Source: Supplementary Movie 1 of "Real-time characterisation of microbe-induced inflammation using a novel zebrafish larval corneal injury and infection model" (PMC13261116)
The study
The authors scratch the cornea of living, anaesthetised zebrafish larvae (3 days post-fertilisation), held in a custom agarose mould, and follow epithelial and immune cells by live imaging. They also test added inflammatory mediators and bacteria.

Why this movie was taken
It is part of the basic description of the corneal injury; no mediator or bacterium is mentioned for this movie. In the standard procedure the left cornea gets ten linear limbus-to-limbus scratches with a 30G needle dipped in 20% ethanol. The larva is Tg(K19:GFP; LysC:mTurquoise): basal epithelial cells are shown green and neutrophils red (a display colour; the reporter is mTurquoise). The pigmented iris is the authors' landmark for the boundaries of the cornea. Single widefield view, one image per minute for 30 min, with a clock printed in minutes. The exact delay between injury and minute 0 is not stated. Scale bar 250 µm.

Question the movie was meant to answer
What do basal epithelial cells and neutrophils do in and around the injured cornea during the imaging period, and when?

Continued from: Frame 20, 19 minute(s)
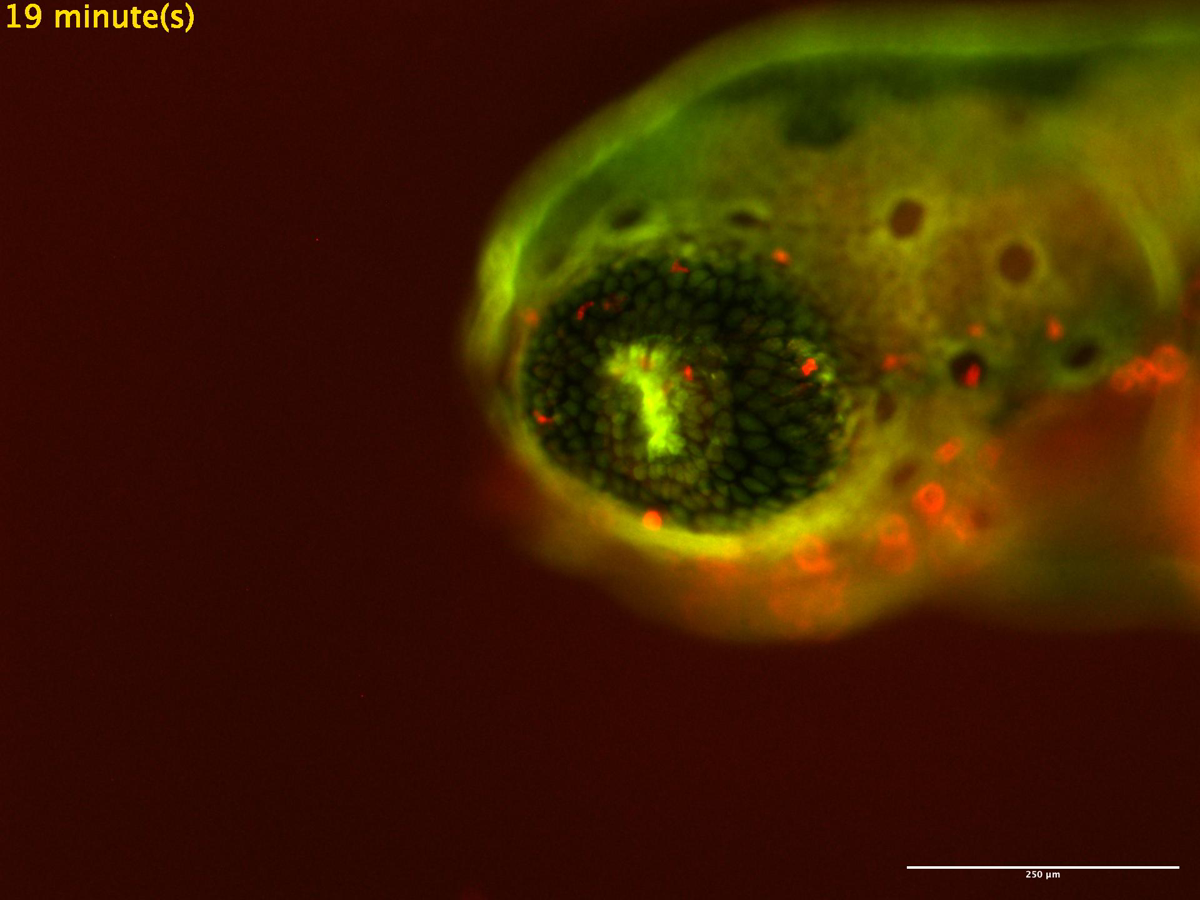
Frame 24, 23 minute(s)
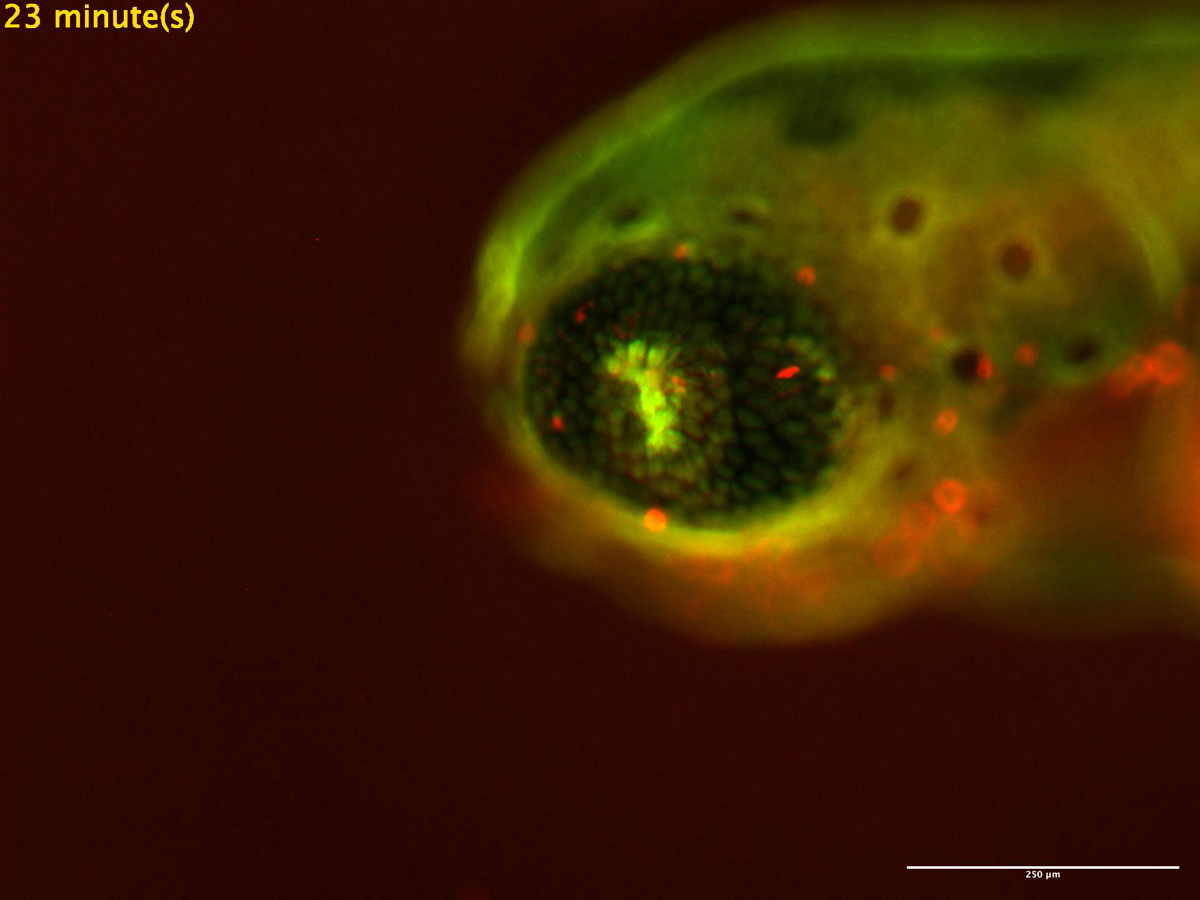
The repaired epithelium stays in place while neutrophils linger at the central mound. The K19:GFP ridge keeps its position and nearly its length, and the caudoventral basal cells still point toward it. Its bright core shrinks slightly and dims by about a tenth, while the skin of the head does not. Focus softens over the same minutes, so I would not yet read this as cells spreading out.

The caudal-flank neutrophil resumes moving from minute 19, crawls about 25-30 µm ventrally along the ridge's caudal edge by minute 21, then doubles back roughly 10-15 µm and overlaps that edge with changing shape. The dorsal cell still seems to hover over the ridge's dorsal part, moving little, and a fainter neighbour creeps roughly 20-25 µm toward it. Turning back and hovering suggest retention near a local cue, probably stressed or dying cells, although adhesion to the packed epithelium could also hold them.

The caudal entrant stretches along its path and advances about 20 µm toward the mound, and the rostral entrant moves about 15 µm inward. Recruitment is not uniform: the dorsocaudal limbal cell reverses caudally, a dorsal cell retreats to the margin, and one keeps to the rostral limbus, creeping ventrally along it. Without a clear new entry, this remains slow accumulation rather than swarming.

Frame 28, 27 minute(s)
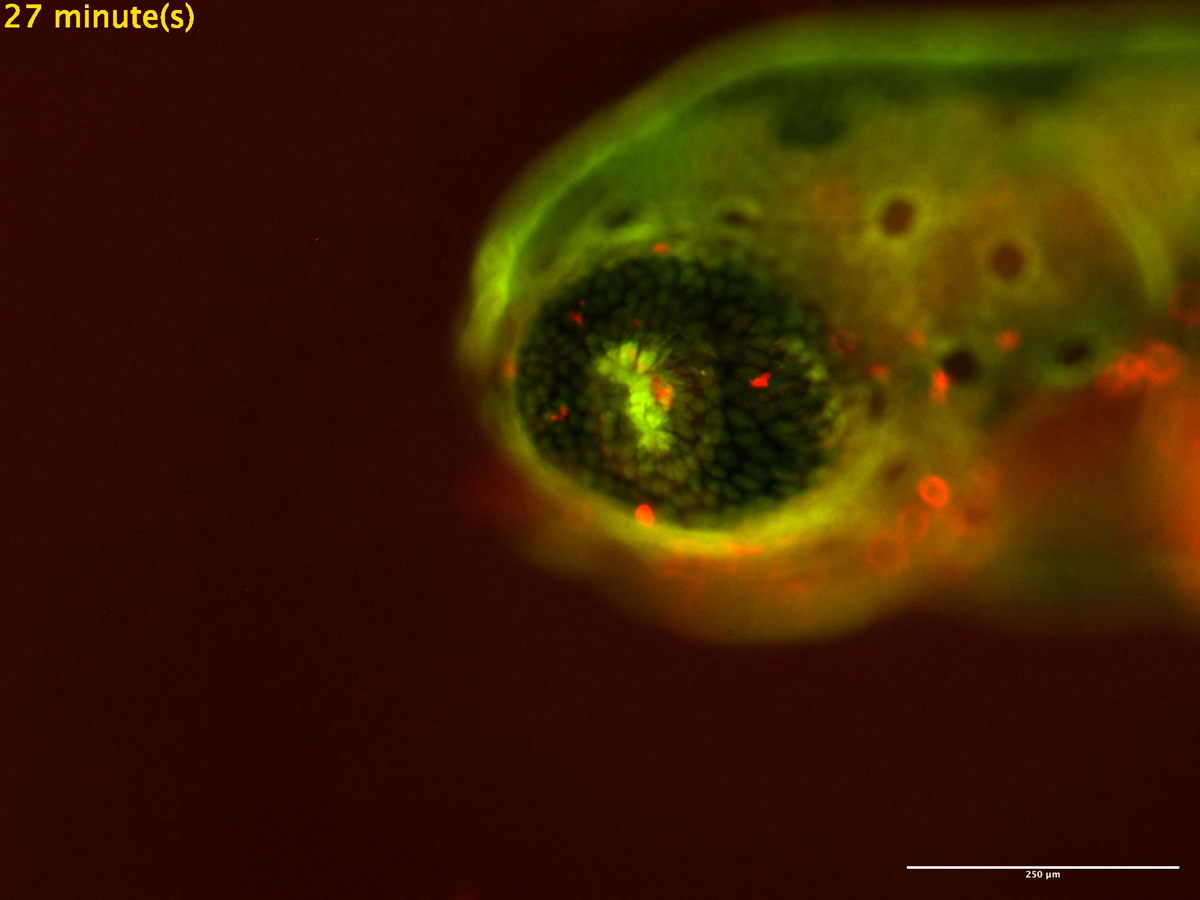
The repaired epithelium no longer moves as a sheet, but its crowded centre is slowly dimming while neutrophils gather there. The K19:GFP ridge keeps its place, and sharper focus by minute 27 resolves slender basal cells still radiating from it, so they had not relaxed at minute 23. Yet the ridge's bright core is smaller than it was at similar sharpness about nine minutes earlier, by roughly 10-15%, and the once continuous streak now looks lumpier, while skin and peripheral corneal cells hold their signal. General bleaching would not do this; cells may be flattening, unstacking or losing reporter, or the mound may be leaving the focal plane. The persistent stretch suggests the sheet remains under tension or adherent in its crawling shape.

The caudal-flank neutrophil advances only about 10 µm while its footprint roughly doubles. The dorsal-end cell closes to within about 20 µm of it at minutes 24-25 and is then hardly distinct, so the two probably overlap. The caudal entrant keeps coming, about 20 µm, stretching then becoming compact. The rostral entrant changes shape but gains only about 10 µm.

Behind the eye, one neutrophil crawls roughly 30-35 µm dorsally and meets another. Out-of-focus LysC signal appears caudal to the limbus at minute 24, and part approaches the eye, probably at another depth. The dorsocaudal limbal cell is lost after minute 25, so recruitment remains patchy.

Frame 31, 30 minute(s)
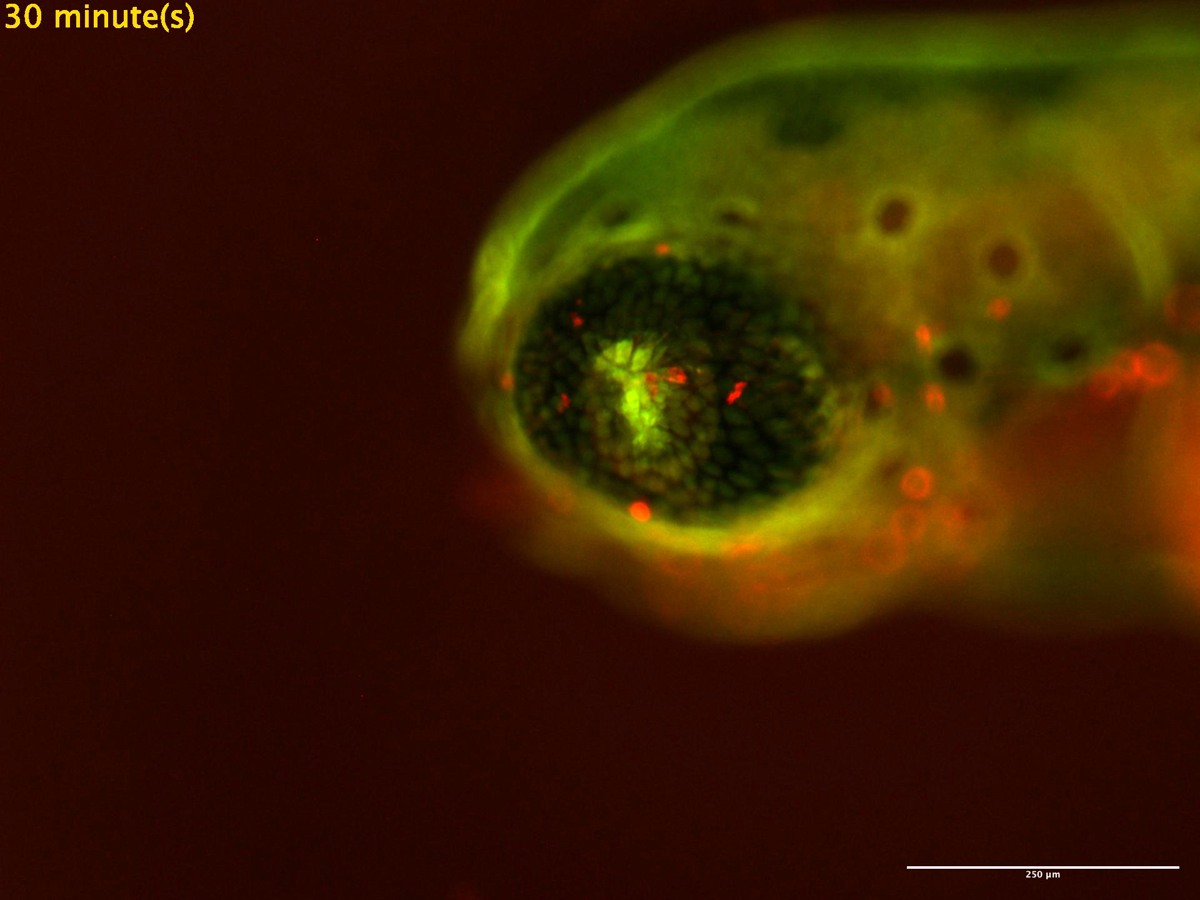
The closed epithelium stays put while its crowded ridge keeps fading and neutrophils turn over around it. No further inward or outward sheet movement is detectable and slender basal cells still radiate from the ridge. Its bright K19:GFP core, however, is slightly shorter and covers about 15% less area than at similar sharpness at minute 23, while skin and peripheral cells stay steady. That may be slow unpacking or loss of reporter from crowded cells, or a shift in depth; this view cannot separate them. Closure does not show whether the barrier is sealed.

The broad LysC-positive body on the ridge's caudal flank stretches at minute 29 and appears as two by minute 30: one remains at the ridge, the other lies roughly 20-25 µm caudally and slightly dorsally. This favours two overlapping neutrophils at minute 27, now perhaps probing separately. Retention there is therefore loose. The caudal entrant elongates and advances another 20 µm or so toward the mound, and the rostral entrant gains 10-15 µm.

Behind the eye, the paired neutrophils separate; one crawls about 40 µm dorsally, while the ventral limbal cell stays put. An out-of-focus neutrophil nearing the dorsocaudal limbus is no longer seen at minute 30, and no new entry is clear. Over 30 minutes, visible epithelial closure takes under ten minutes; sparse neutrophil accumulation follows more slowly.

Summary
The larval cornea repairs itself by moving its existing basal cells, while neutrophils crawl in from the limbus. At minute 0, K19:GFP basal cells surround a central bare area up to roughly 150 µm across. By minute 2 it has lost about 70% of its extent; by minute 5 only a dim clearing some 35 µm wide remains, and by minute 7 none is resolved. Cells move inward at about 5-10 µm per minute during closure, slow to 2-3 µm per minute by minutes 8-11, and stop at about minute 12. They leave a bright ridge roughly 100-120 µm long, which stays in place but slowly dims. Slender cells still radiate from it at minute 30. This speed fits collective crawling, probably triggered by osmotic, electrical and damage cues, rather than proliferation.

A few neutrophils are at the margins at minute 0, and one tracks the closing ventral seam by minute 5. Others approach from several sides by minute 15, overlap the ridge from about minutes 18-23 and linger loosely. A caudal cell enters around minutes 15-19 and is still approaching at minute 30. Numbers stay low, and some cells turn back or crawl away.

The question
The movie answers this partly. For basal cells the sequence is fairly clear: inward convergence at minutes 0-5, visible coverage by 7-8, slowing compaction until about 11-12, then a sheet that stays put to 30 while its ridge dims. A confocal movie from the same study also shows a bare corneal area closing within about four minutes, followed by neutrophil gathering. Focus shifts and the unknown injury delay leave the original wound size and true closure time uncertain here. For neutrophils, minutes 2-5 show early movement, 15-19 multidirectional approach and caudal entry, and 23-30 loose retention at the ridge without swarming. Whether the first cells were resident or recruited is unresolved, as are depth, exact numbers and barrier recovery. Without an uninjured control, neither response can be attributed strictly to scratching.

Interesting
1. The basal epithelium overshoots coverage, leaving a ridge with radiating, elongated cells through minute 30. The ridge's bright core then loses roughly 40% of its area between minutes 12 and 30 while surrounding cells keep their signal. Falling sharpness exaggerates this, but part remains when equally sharp frames are compared. Cells could be unstacking, losing reporter or leaving focus. The ridge's persistence is fairly certain, stacking is probable, the cause of dimming is open. Confocal z-stacks with membrane and nuclear reporters, a death dye and imaging over hours would test this.

2. Neutrophils reach the ridge mostly after closure, and some slow there. Coverage may not need them, and they may respond to stressed cells at the seam. The order is moderately certain, the cause speculative. Depleting neutrophils, imaging hydrogen peroxide or blocking its production, and comparing uninjured corneas would separate these ideas.

3. The irregular, bright caudal limbal epithelium dims by roughly a fifth over the movie, and one neutrophil enters there, travelling very roughly 80 µm inward by minute 30. This could be a second repair site or entry route, but one entrant and focus changes make confidence low. Targeted laser wounds at different limbal positions, with cells tracked in three dimensions, would test it.

